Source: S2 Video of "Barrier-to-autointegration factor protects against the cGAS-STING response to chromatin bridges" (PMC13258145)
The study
The authors perturb mitosis in cultured human cells, by inhibiting the spindle-assembly checkpoint kinase MPS1 with the drug Reversine, by depleting the DNA-binding protein BAF with siRNA, or both, and examine nuclear defects, chromatin bridges (threads of chromatin linking daughter cells after division) and innate immune signalling.

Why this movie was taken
It is the BAF siRNA + Reversine condition; a companion movie shows control siRNA + Reversine. The cells are MDA-MB-231 breast cancer cells expressing H2B-mCherry (chromatin) and α-Tubulin-GFP (microtubules). Two panels show the same field: left, a magenta channel alone, apparently H2B-mCherry; right, magenta merged with a weak green signal, apparently tubulin (panels are unlabelled). Frames are maximum-intensity projections from a spinning disk confocal microscope. Filming was every 10 min for 12 h, but the file has only 21 frames, so the interval between the frames shown is uncertain; no clock is printed. Scale bar 5 µm.

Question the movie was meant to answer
What happens over time to a chromatin bridge in a Reversine-treated cell when BAF is depleted?

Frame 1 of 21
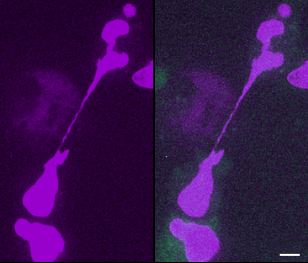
Two daughter nuclei are still tied together by a chromatin bridge after a faulty division. MPS1 normally holds anaphase back until every kinetochore is attached to spindle microtubules. With Reversine blocking it, cells separate chromosomes too early, and mis-segregated or entangled DNA can be left in micronuclei or stretched between the daughters. BAF normally crosslinks chromatin so that the nuclear envelope can assemble around it (PMC10668030), and it recruits repair proteins and membranes to ruptures (PMC8909658). The experiment asks how a bridge fares when BAF is scarce: whether it persists, retracts, breaks or changes form.

Here H2B marks a continuous thread roughly 15–20 µm long, depending on where the tapered bases are taken to end. Faint tubulin fills two separate cell bodies and a thin strand along the bridge, so the chromatin probably runs inside a cytoplasmic canal rather than bare between the cells. No spindle or distinct midbody is visible, so both nuclei are probably in interphase but abscission cannot be judged.

Both nuclei taper into the thread, which suggests tension. The lower one is pear-shaped with a small side projection at the bridge base; the upper one is two lobes joined by a neck, with a micronucleus-like body beside it. Lobes and micronuclei also occur in the companion control with BAF present, so these shapes need not come from BAF loss.

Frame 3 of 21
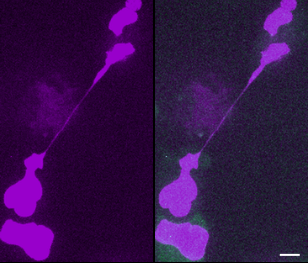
The daughters are pulling further apart while the bridge holds, thinning the thread and deforming the chromatin at both ends. The gap between the main nuclear masses has widened from about 20 to 28 µm. The H2B thread is still continuous, about 22 µm long, but its signal above background has fallen by nearly half, so there is less histone per unit length. Stretching alone could cause this; stretched bridges are also known to lose nucleosomes (PMC7347108), and H2B intensity cannot separate the two. Tubulin still follows the bridge as a thin strand, and the upper cell narrows toward it, so a cytoplasmic canal probably persists.

In the upper daughter, the neck joining the two lobes has given way. The outer lobe has moved off with a pointed stub, leaving the bridge anchored to a smaller chromatin mass, though a strand too faint to detect may still link them. The micronucleus-like body now abuts or overlaps the outer lobe, and a projection cannot show fusion.

The lower nucleus has pinched into a bridge-side lobe, which has taken in the side projection, and a newly lobed main body. Probably cell movement and cytoskeletal pull, passed through the bridge, are drawing the nuclei out; whether low BAF makes them yield more easily is not shown here.

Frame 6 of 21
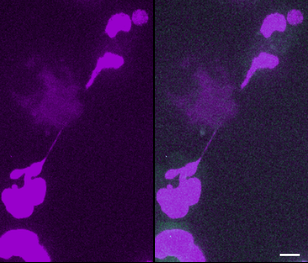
The bridge is losing detectable chromatin near the upper daughter while its far end stays in line, so thinning is shown but a break is not. H2B along the thread dropped further, and a stretch of about 4 µm beside the upper nucleus's tapered tail is now empty, while the part attached to the lower daughter is still clear. An out-of-focus cell overlaps the middle of the bridge and hides it.

The bridge bases stayed about 22 µm apart throughout, so further lengthening does not explain the fading. Nucleosome loss, chromatin draining toward the ends, or this stretch leaving the imaged depth could. Tubulin also disappears from the upper third of the bridge in this frame, though it was there just before; loss of both signals from the same stretch fits a change in depth or a thinned canal. Neither remnant has recoiled: the lower thread is straight and the two ends still point at each other.

Both nuclei keep remodelling. The lower one's bridge-side lobe has become a crosswise arm on a narrow stalk, suggesting persistent local pull. The micronucleus-like body now sits as a separate, dimmer sphere, so its earlier contact with the outer lobe was not lasting fusion.

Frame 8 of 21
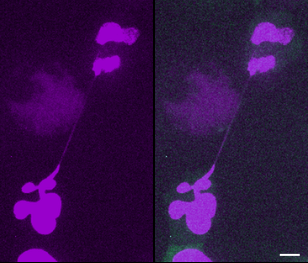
The bridge is intact and the upper cell is rounding up around its end of it. H2B forms one fine line running from the lower nucleus to the upper one, weak but above background beside the upper nucleus, where it had been missing. Chromatin there was therefore too sparse to detect, or briefly outside the imaged depth.

Faint tubulin shows the upper cell change from an elongated body pointing down the bridge to a nearly round one. Its nucleus has lost the thick tail over the same interval, and the thin part of the bridge has lengthened from about 22 to 25–27 µm, although the main nuclear bodies moved apart by only about 2 µm. Tail chromatin has probably been drawn back into the nucleus as the cell rounded, or spun out into the thread. Tubulin beside the upper part of the bridge is now barely detectable, as expected if the canal is thinning. The lower lobe has meanwhile formed a longer taper, as if tension were drawing chromatin out of it.

The lower nucleus also bulges a large round side lobe. The micronucleus-like body touches the outer lobe again and its H2B has become patchy, perhaps through altered compaction, rupture or blurring, which needs an envelope marker to test.

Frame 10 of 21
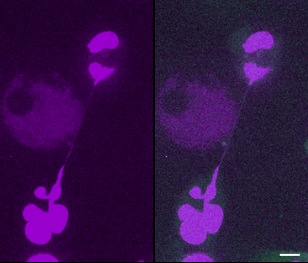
The bridge is still holding, and its apparent length now changes mainly with how much nuclear chromatin is pulled into its ends. The H2B thread stays traceable though very faint, yet its thin part has shortened to about 23 µm while the main nuclear bodies remain about as far apart. The upper cell remains compact and rounded in the tubulin signal; its inner lobe was briefly blunt at the bridge, then regained a pointed tail, so the attachment still transmits some pull. The lower bridge-side lobe stretched into a taper and has narrowed into a spindle aligned with the thread, as expected if tension is concentrated there.

The lower main body has reshaped into three smooth lobes, showing a deformable nucleus; changing cytoskeletal forces could do this, and lobing alone does not reveal BAF loss.

The patchy micronucleus-like body is no longer distinct beside the upper outer lobe. It may have merged, become hidden in projection, or lost H2B; none is proven. A small tubulin-positive speck lay about 2 µm to the side of the bridge and is now in line with it. It might be a midbody remnant, but it also sits at the edge of the out-of-focus cell and could be debris.

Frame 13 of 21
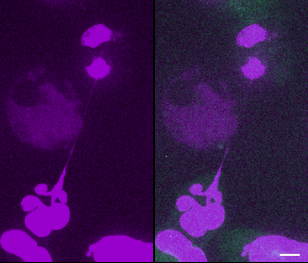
The bridge is still intact, and the upper cell is spreading out again around its end of it. H2B remains traceable as a faint thread about 24 µm long with little change in strength, so this chromatin is neither being resolved nor pulled apart quickly. Tubulin shows the upper cell elongating from its rounded state and reaching a brighter neighbouring cell.

The lower nucleus keeps smooth, rounded lobes, as expected if its envelope still contains pressurised nucleoplasm. One lobe has drawn out onto a neck, and the bridge-side lobe has budded toward the main body, enclosing a small chromatin-free gap; a projection cannot show whether they fused.

The upper inner lobe has lost its tail and rounded up with an uneven outline, without shrinking, and the outer lobe looks pitted at its edge. Rupture could do this, but these nuclei are blurrier than the lower one, and pits also appeared in a neighbour's nucleus at the start, where H2B fell just below display saturation. The change is therefore weak evidence for envelope damage.

A faint H2B patch persists beside the outer lobe. If it is the former micronucleus-like body, losing or dispersing its chromatin, or dimming as it leaves the imaged depth, now seems likelier than merging.

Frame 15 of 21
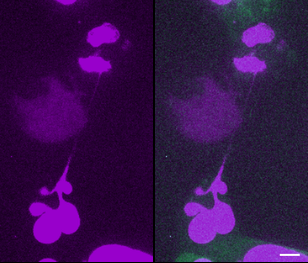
The bridge still holds at about 25 µm, while chromatin shifts at its lower base. The lower taper first became longer and brighter as H2B faded from view near the upper daughter; then the taper shortened and a faint upper segment was detectable again, with the middle now too weak to see. Chromatin may be sliding in and out of the base, or the thread may be leaving the imaged depth, so this flicker is not evidence of a break.

The lower nucleus's bridge-side lobe has separated from the main body except for one narrow stalk. The gap seen earlier was therefore enclosed by temporary contact or overlap, not lasting fusion. Its side knob has shrunk and blurred. Tubulin shows the lower cell itself beginning to taper along the bridge.

The upper inner lobe has spread into an uneven bar across the bridge axis, with an H2B wisp facing the outer lobe, whose rim is pitted and dim. The upper cell now lies spread against its bright neighbour, so its reshaping may be flattening the lobe; poorly contained chromatin after envelope rupture is another possibility. Mitotic condensation is unlikely, since tubulin forms no spindle and the cell is not rounded. The faint, clumpy patch now lies apart from the outer lobe.

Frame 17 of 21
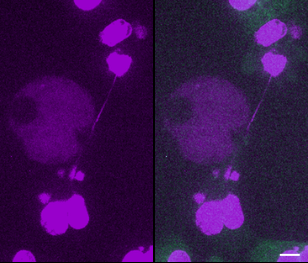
The lower cell is extending a tapered, tubulin-positive process up along the bridge while chromatin at its bridge base fades and fragments in appearance. The process narrows toward the upper daughter and reaches roughly 13 µm beyond the main nuclear body, so the cell is probably elongating or crawling along the tether.

Over the same interval the tapered bridge-side lobe first shrank to a small block on a faint stalk, then appeared as several clumps with no clear link to the main body. The main body's side lobe likewise became a ragged clump. Losing the envelope and its trapped nucleoplasm would let chromatin collapse like this. However, the clumps are dimmer and softer-edged than the main body, so parts of a lobe lifted out of the imaged depth would look similar. The main body remains large, with only slight pitting, which argues against apoptotic fragmentation.

As the taper vanished, H2B became clearer along the thread, perhaps because taper chromatin fed into it. H2B is now stronger in the upper half, with a local thickening, and barely detectable toward the clumps. The thread remains straight, so a break is possible but unproven.

The upper inner lobe has recompacted from a bar into an angular mass, while a chromatin-poor crescent separates the outer lobe's bulk from a thin H2B rim.

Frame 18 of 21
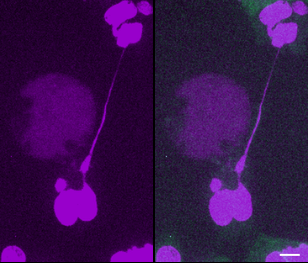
The bridge is intact and richer in visible chromatin even as the daughters move apart. The main nuclear masses are about 4–5 µm further apart and the thread has grown to nearly 29 µm. Stretching alone should thin and dim it, yet its H2B signal is more than twice as strong and thickest through the lower two-thirds.

Tubulin shows the lower cell's process now extending about 20 µm beyond its nucleus, covering much of this bright stretch. Chromatin is therefore probably being drawn out of the lower nucleus into the elongating process. Better focus could add to the brightness, since other small, dim chromatin bodies brightened in the same frame.

The clumps at the lower base are replaced by one spindle-shaped mass, linked by a thin stalk to a peak on the main body, as expected if tension passes through to that nucleus. They were thus probably parts of a connected, deformed lobe, not free fragments.

The lower body and its side lobe are smooth again, which argues against lasting envelope collapse and against apoptosis; either rupture with repair or a temporary shift out of the imaged depth remains possible. In the upper daughter, the inner lobe has broadened and a side strand now appears to join it to the outer lobe, though projection could mimic contact. The patch beside them is again compact and brighter, though still speckled.

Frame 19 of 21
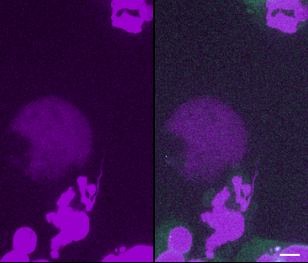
The bridge has most likely broken, and its lower end has recoiled. H2B now runs only about 15 µm from the lower base as a thin, wavy strand that fades to a free tip, leaving roughly 30 µm without a detectable thread up to the other daughter. Earlier gaps lay along a straight, tensioned thread; this remnant is slack, and the main nuclear masses have moved about 7 µm further apart, as expected once a tether fails. The lower cell's tubulin-positive process has also pulled back, by about 15 µm, into a compact body, so the cell end recoiled with the chromatin. A bare DNA link cannot be excluded.

The thread was thinnest near the upper daughter, so it probably failed there. In other cells actomyosin force is needed to break bridges in interphase, and nucleases such as TREX1 have also been proposed (PMC7347108); neither is reported here. The single spindle-shaped mass at the lower base has become larger folded, branched arms, probably from recoiling bridge chromatin piling up there.

The lower main body has become irregular, with several projections, and the upper lobes now form a ring around chromatin-poor gaps. Sudden loss of tension, cell retraction, or envelope rupture could explain this; no envelope marker tells them apart.

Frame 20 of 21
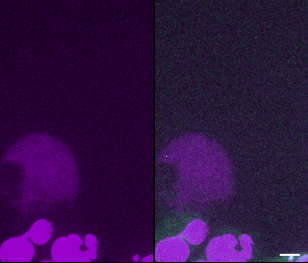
The daughters are now probably free of each other, and the lower one appears to have reeled in its half of the broken bridge. The main nuclear masses were already over 40 µm apart edge to edge. The upper daughter has since left the field and the lower has moved about 6 µm away from it, so the gap is now probably at least 50 µm. The lower daughter can still be recognised by its dim tubulin between two brighter neighbours. Those neighbours' nuclei moved in other directions, so most of this shift is probably cell migration, and it supports the break.

H2B no longer marks a strand or free tip, and no chromatin is left in the gap. The branched arms have become a hooked lobe folded against the lower nucleus, with a small chromatin-free notch. Slack bridge chromatin was probably withdrawn into that lobe, although degradation or loss of focus could also hide it.

The visible part of the main body is rounded again, so its irregular shape was temporary, perhaps a response to recoil or to the cell retracting. Envelope rupture remains untested, and part of this nucleus lies outside the field.

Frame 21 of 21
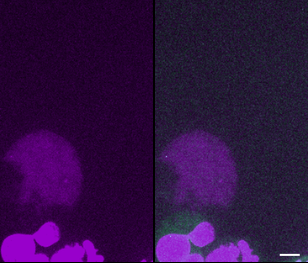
The lower daughter's nucleus is changing outline again although no tether is visible, so bridge tension or recoil alone cannot explain its unstable shape. Its main body has gone from smooth and rounded to finely scalloped, and the hooked lobe has opened into a ragged, knobbed arm with a clear gap between them. They may still join beyond the field edge, but the earlier fold was at least partly contact rather than fusion. This weakens my suggestion that the irregularity was a passing response to recoil.

The neighbour's smooth lobes, on a narrow neck, kept their outline and sharpness, so the whole field did not lose focus. The scalloped nucleus itself, however, became softer-edged, so its top may be leaving the imaged depth as well as changing shape. Envelope rupture with poor resealing is possible when BAF is low, but so are chromatin condensation or early death; no spindle is visible in the faint tubulin.

No H2B thread has reappeared, which supports a lasting break. In this cell the bridge persisted, became richer in chromatin, then broke and retracted. The companion control's bridge stayed tied, but one pair of cells per condition cannot establish that BAF loss caused the difference.

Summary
At the start, two daughter nuclei are tied by an H2B-positive bridge, with faint tubulin along it; the division that formed it was not filmed. Reversine disables the checkpoint that holds anaphase back, so DNA can stay stretched between daughters. Low BAF should weaken nuclear assembly and repair, though no envelope was labelled.

From frames 1 to 16 the thread held while lengthening from under 20 to about 25–28 µm. Its H2B signal fell about fivefold by frames 8–15, with stretches too faint to detect. The upper cell rounded up (frames 7–10), then spread again. In frames 15–18 the lower cell extended a tubulin-positive process along the bridge, and by frame 18 the thread, about 29 µm long, had become thick with H2B. By frame 19 it had probably snapped near the upper daughter: the process pulled back, leaving a slack remnant that disappeared by frame 20.

If frames are 10 min apart, the break came at 170–180 min; if they span 12 h, at about 10.2–10.8 h. The control file holds 72 frames, matching 10 min for 12 h. Nuclei here change more per frame than in the control, which leans toward wider spacing, but the cells and nuclear sizes differ. The upper daughter left the field, so the final gap is known only to be probably 50 µm or more.

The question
In this cell the bridge persisted for most of the movie, thinned, became richer in chromatin, then apparently broke and was withdrawn or lost from view. Frames 1, 8 and 16 show persistence, frame 18 the thickened, continuous thread, frame 19 the wavy free end, and frames 20–21 no thread. In the companion control the bridge was still visible after 12 h. Its H2B also vanished from the upper part for a time (about frames 18–32) and returned by frame 35, so a gap alone does not show a break. Here the slack end, retracting process and separating daughters make a break likely, but H2B cannot exclude a bare DNA link. The comparison agrees with BAF loss favouring breakage. However, the control daughters stayed roughly 20 µm apart while these stretched their bridge to 29 µm, so cell movement may explain the difference, and it is one bridge per condition.

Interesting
1. The bridge thickened while lengthening, as the lower cell's process grew along it. The process may have dragged nuclear chromatin into the bridge just before failure. Fairly likely, though focus may contribute. Photoactivating H2B at the base, with a membrane marker and unsaturated z-stacks, would show whether chromatin flows in.

2. The bridge broke at only about 29 µm, whereas bridges in another cell type reached well over 100 µm before breaking or mitosis (PMC7347108). BAF-poor bridges may be mechanically weaker or more exposed to nucleases; low confidence from one cell. Measuring length and pulling speed at breakage in many cells, with actomyosin inhibitors and TREX1 loss, would separate these.

3. Nuclear outlines switched between smooth and ragged, and the micronucleus-like body went from compact (frame 1) to patchy (8), faint (15) and brighter again (18). Rupture and repair could do this; low confidence, because the ragged bodies were often dimmer and softer-edged, as if leaving the imaged depth. Lobes and micronuclei also occur in the control, so they are not specific to BAF loss. NLS, lamin and cGAS reporters imaged in z would test this.

